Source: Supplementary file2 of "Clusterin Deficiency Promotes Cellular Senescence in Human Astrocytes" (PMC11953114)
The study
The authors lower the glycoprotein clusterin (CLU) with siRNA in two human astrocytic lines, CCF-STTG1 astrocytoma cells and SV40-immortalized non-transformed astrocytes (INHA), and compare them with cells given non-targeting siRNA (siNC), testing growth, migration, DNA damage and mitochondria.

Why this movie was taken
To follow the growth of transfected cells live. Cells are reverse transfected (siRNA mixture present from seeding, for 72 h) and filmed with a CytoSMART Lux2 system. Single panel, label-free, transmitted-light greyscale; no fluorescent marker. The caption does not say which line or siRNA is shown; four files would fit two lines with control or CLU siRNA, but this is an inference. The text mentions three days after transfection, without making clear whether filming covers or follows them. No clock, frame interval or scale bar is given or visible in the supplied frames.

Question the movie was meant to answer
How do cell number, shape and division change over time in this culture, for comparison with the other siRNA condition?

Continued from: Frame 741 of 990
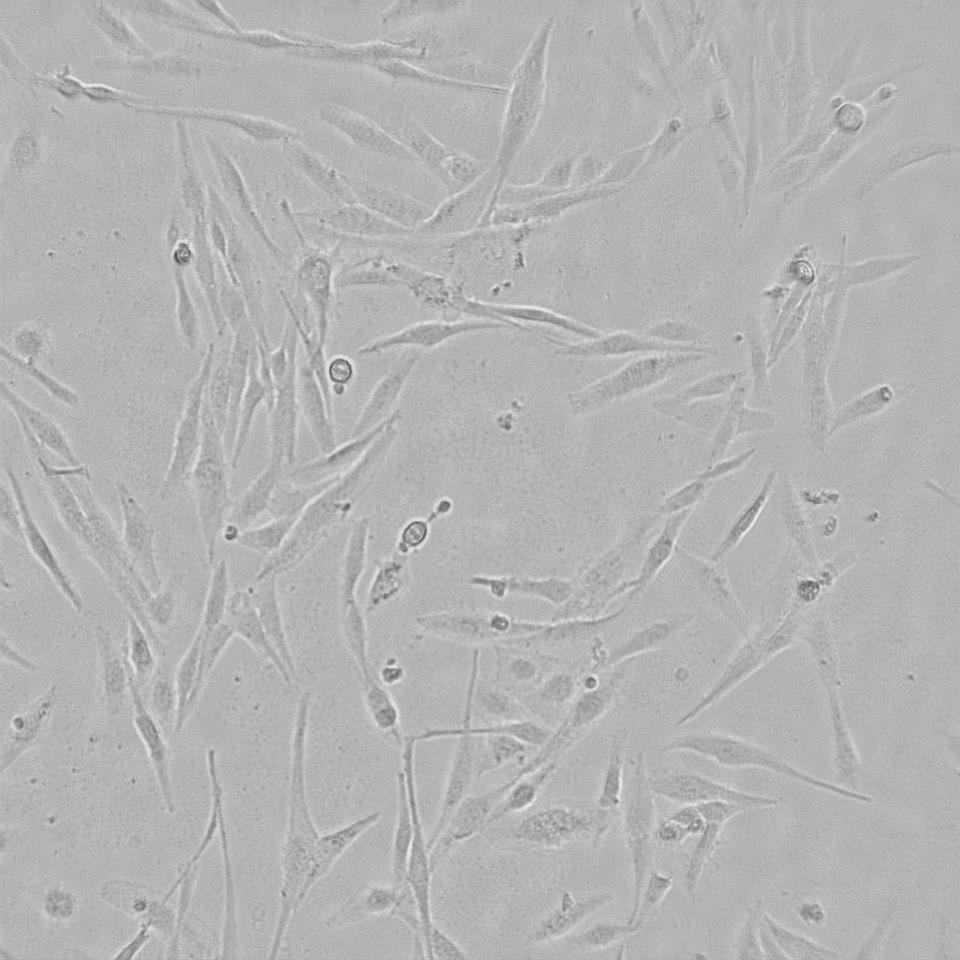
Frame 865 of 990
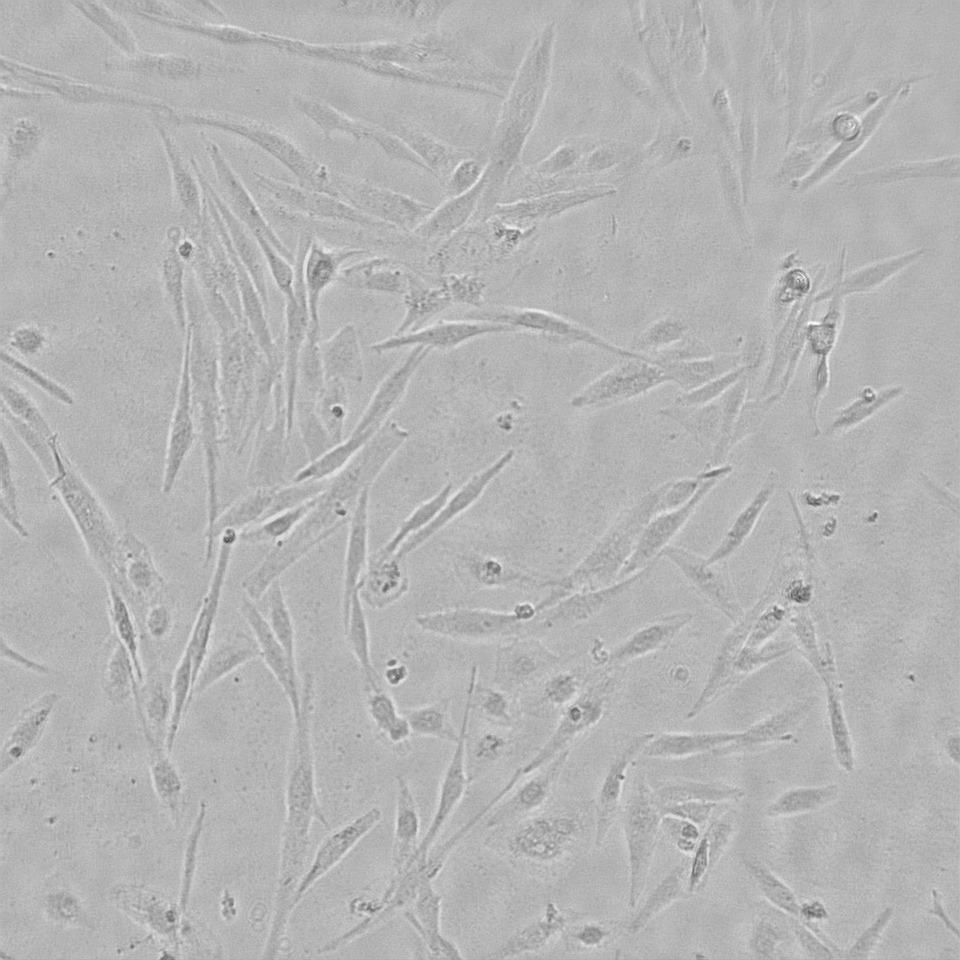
The two barred cells divide, supporting the metaphase reading. The one beneath the branched cell splits lengthwise along the bundle, keeps lobed daughters for a while, then flattens, and a cell right beside them rounds and divides in turn; the one below the open centre respreads faster, leaving two parallel spindles that slide past each other.

Other cells repeat this, but at wider intervals than in the earlier run. The long lower-right spindle rapidly becomes a two-lobed body, then two tapered cells in line. Late on, a granular cell among the central spindles rounds, cleaves and respreads as two ragged granular cells, presumably sharing its inclusions. A right-hand spindle also becomes two cells stacked along its track, the lower one re-extending down it. Below, another spindle rounds, forms a blebbing, lobed cluster and gives thin sheets, so division there is probable but its daughters are uncertain.

The upper-right sphere outlasts all these mitoses. It keeps its size and smooth rim and sheds no fragments, so an extreme mitotic delay and a detached, carried cell both remain open. I must correct the left-bundle "mitotic entry": that dark body merely persists on its spindle. The broad granular cell near the bottom stays flat and undivided, compatible with post-slippage arrest, though unproven.

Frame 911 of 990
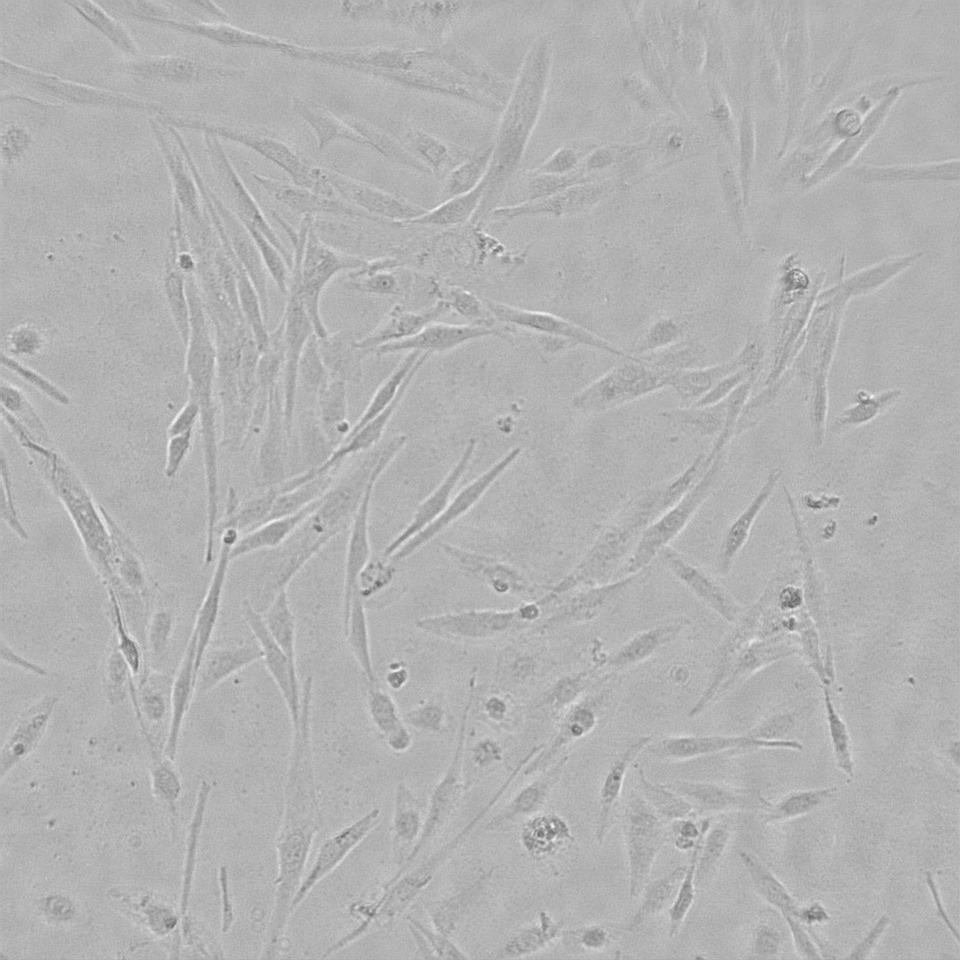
A spindle at the outer edge of the left bundle completes the whole division cycle within this interval. It first shortens, leaving a knob at its retracting end, then becomes a bright-rimmed sphere with a faint bar, probably the metaphase plate. It splits into two equal daughters stacked along the mother's old axis, as the bar predicted. They stay rounded for a while, then quickly taper in line, presumably as integrin adhesions re-form.

The two ragged granular daughters also spread and elongate, supporting viable division, and the stacked right-hand pair gives way to slender spindles. The branched cell's dense body flattens without dividing, so its thickness was contraction rather than mitosis.

I must revise the suggestion of lasting arrest in the broad granular cell near the bottom: after staying flat for over half the interval, it contracts into a dense, granular mound with a ragged edge. A second mitotic attempt or apoptosis both fit; cleavage would distinguish them.

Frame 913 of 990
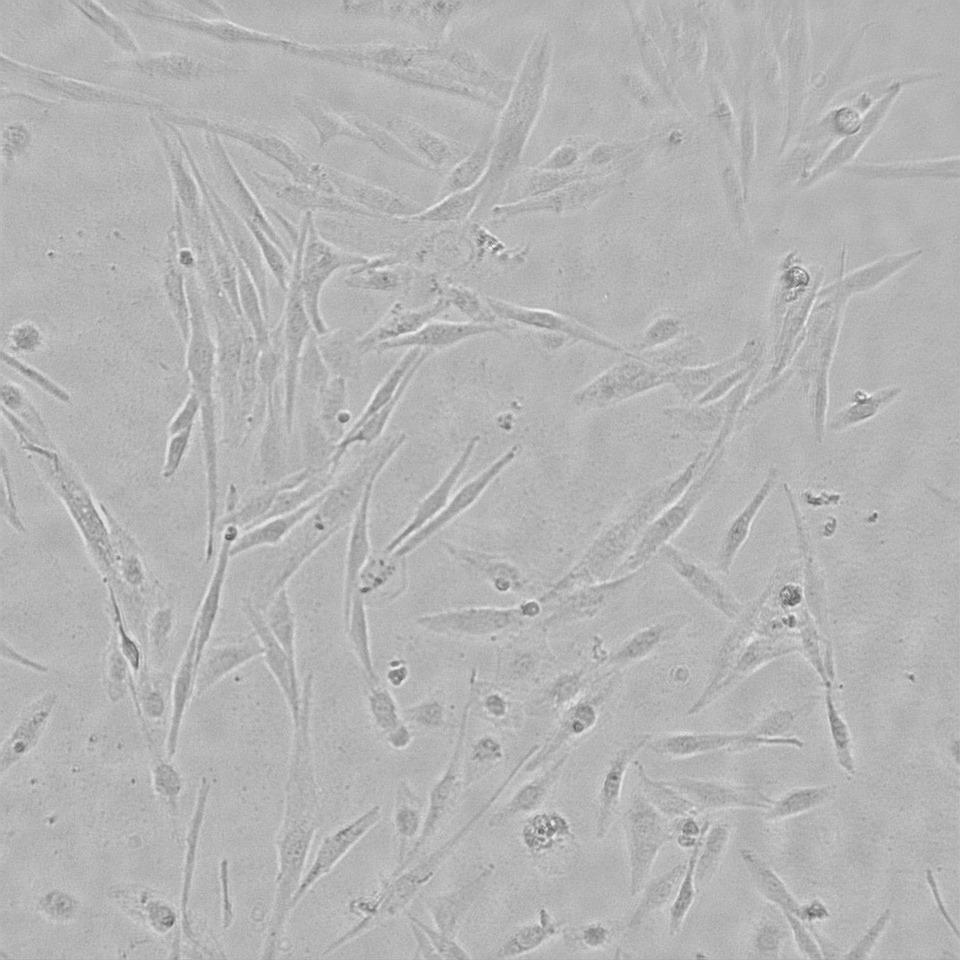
The culture hardly changes over this short interval, and I see no new rounding or cleavage. The broad granular cell near the bottom stays a single contracted mound whose knobbly edge first spreads slightly, then tightens, probably as actomyosin pushes out and retracts small blebs. It shows neither a furrow nor separate fragments, so a second mitotic attempt and apoptosis both remain open. A faint thin border may lie beneath it, which would mean it is still partly attached.

Thin skirts now also show around the granular body beside the central spindles and around two small compact bodies above the mound. They appear within a frame or so, along with sharper edges across the field, so a focus change probably reveals existing lamellae rather than sudden spreading. Some of these compact bodies may therefore be the thick centres of very flat cells, or cargo on them, rather than dead cells.

The daughters beside the left bundle remain in line, still rebuilding their adhesions.

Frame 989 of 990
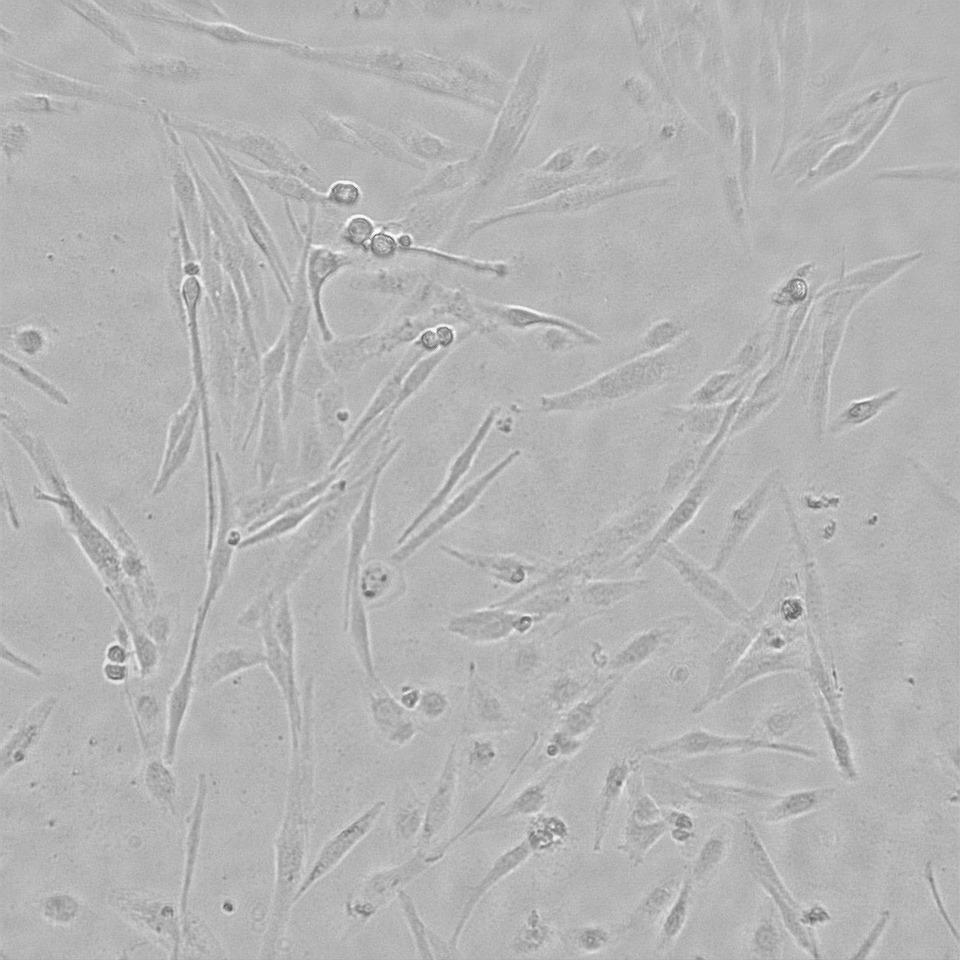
The culture is still dividing at the end, but less often than in the earlier run of mitoses, although more cells are present. The thin, granule-bearing cell at upper centre stays flat at first, then quickly contracts into one large sphere trailing a long process, and later cleaves with heavy blebbing into two main bodies with small beads between them. These begin to stretch, then round up again, so adhesion is recovering poorly; a further sphere above them is a neighbour that has just rounded.

A left-bundle cell and one below centre divide and respread in line within the interval. A broad flat cell beside the granular mound rounds, cleaves into blebbing lobes and spreads again as thin sheets. Further probable pairs form at far left and on the central spindles.

The upper-right sphere becomes knobbly, then flattens into one or more elongated cells, so it was alive, and a very long mitotic delay is likelier than a dead body. The granular mound shows no cleavage; the spindle now touching it crawled in from beyond rather than emerging from it.

Growth is established, though it appears to be slowing while open space remains, which argues against simple crowding. Clusterin's role requires the matched culture.

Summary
These human astrocytic cells rebuild adhesion and polarity after seeding, then alternate between a long, motile spindle phase and brief mitotic rounding. Only frame numbers are available, so I cannot give hours. At frame 1 most founders are rounded and settling. By frame 45 most have flattened, and by frame 171 they are migrating spindles, often aligned with neighbours, presumably through integrin adhesion and polarised actomyosin.

The first clear divisions come at about frames 171–193, 225–251 and 271–291, each with two bodies that respread. Divisions then become frequent and cluster around 507–569, when twenty or more cells enter mitosis. They thin out afterwards, to roughly six to ten per hundred frames after 670. In the usual cycle a spindle rounds, sometimes shows a probable metaphase bar, cleaves within about 6 to 16 frames, and its daughters flatten, often in line. CDK1-driven adhesion loss, cortical stiffening and their reversal probably underlie this.

A minority stay round far longer. Some eventually divide or flatten, and a few become granular or fragment. The culture ends more crowded but not confluent; the area occupied by cells rises until about frame 650 and then hardly changes, so growth seems to slow.

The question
The movie answers partly. Cell shape is clear: round (1), flat (45), spindle (171 onward), with transient mitotic rounding. Division is clear too, from 171–291 through 335–397, 515–561, 741–865 and 989. Cell number rises, since many divisions yield surviving daughters and visible deaths look few, but an exact rate is not measurable. The field jumps at about frames 511, 529–531 and 551–561, early clumps and late attachers confuse counts, and there is no time scale. Peak division overlaps the first jumps, so an effect of handling on its timing cannot be excluded, although rounding had already increased just before.

The comparison needs labels. A companion culture of almost equal length (987 frames), displaced at about the same frames, shows far fewer mitotic cells over 401–631, and its occupied area barely grows. If the two are the siRNA conditions of one line, this is the faster-growing one; but neither line nor siRNA is identified, so this cannot be assigned to clusterin.

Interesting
First, many daughters respread along the mother's old axis, sometimes over her retained process (507, 671, 865). Retained adhesions may transmit polarity and keep bundles aligned, as retraction fibres do in other cells (PMC7614879). The pattern is fairly certain, the mechanism here a guess. Test it by imaging integrin and membrane markers and cutting retraction fibres by laser.

Second, mitotic rounding varies greatly. One tethered sphere with a faint bar cleaves only after about 90 frames (583–675), and one at upper right stays round for roughly 260 (671–929) before flattening. Another near the bottom becomes one broad, granular cell (507–631) and later a mound (911), and a fourth, round from about 549, collapses into debris (671). Delay is likely; slippage and polyploidy are unproven. Test with a histone reporter, a spindle-checkpoint inhibitor and DNA-damage markers, in both siRNA conditions.

Third, spindles carry dense granular bodies that gather, move to cell tips, break up or are left behind (295, 507, 631, 729). They could be dead-cell remnants being cleared, or the cells' own inclusions. Carriage is clear, engulfment uncertain. Clusterin's effect on uptake depends on cargo and cell: it helps macrophages take up late apoptotic cells (PMC4917652) but limits uptake of alpha-synuclein fibrils by astrocytes (PMC7821254). A pH-sensitive dye on added debris, with annexin V, could test which holds here, with and without knockdown.

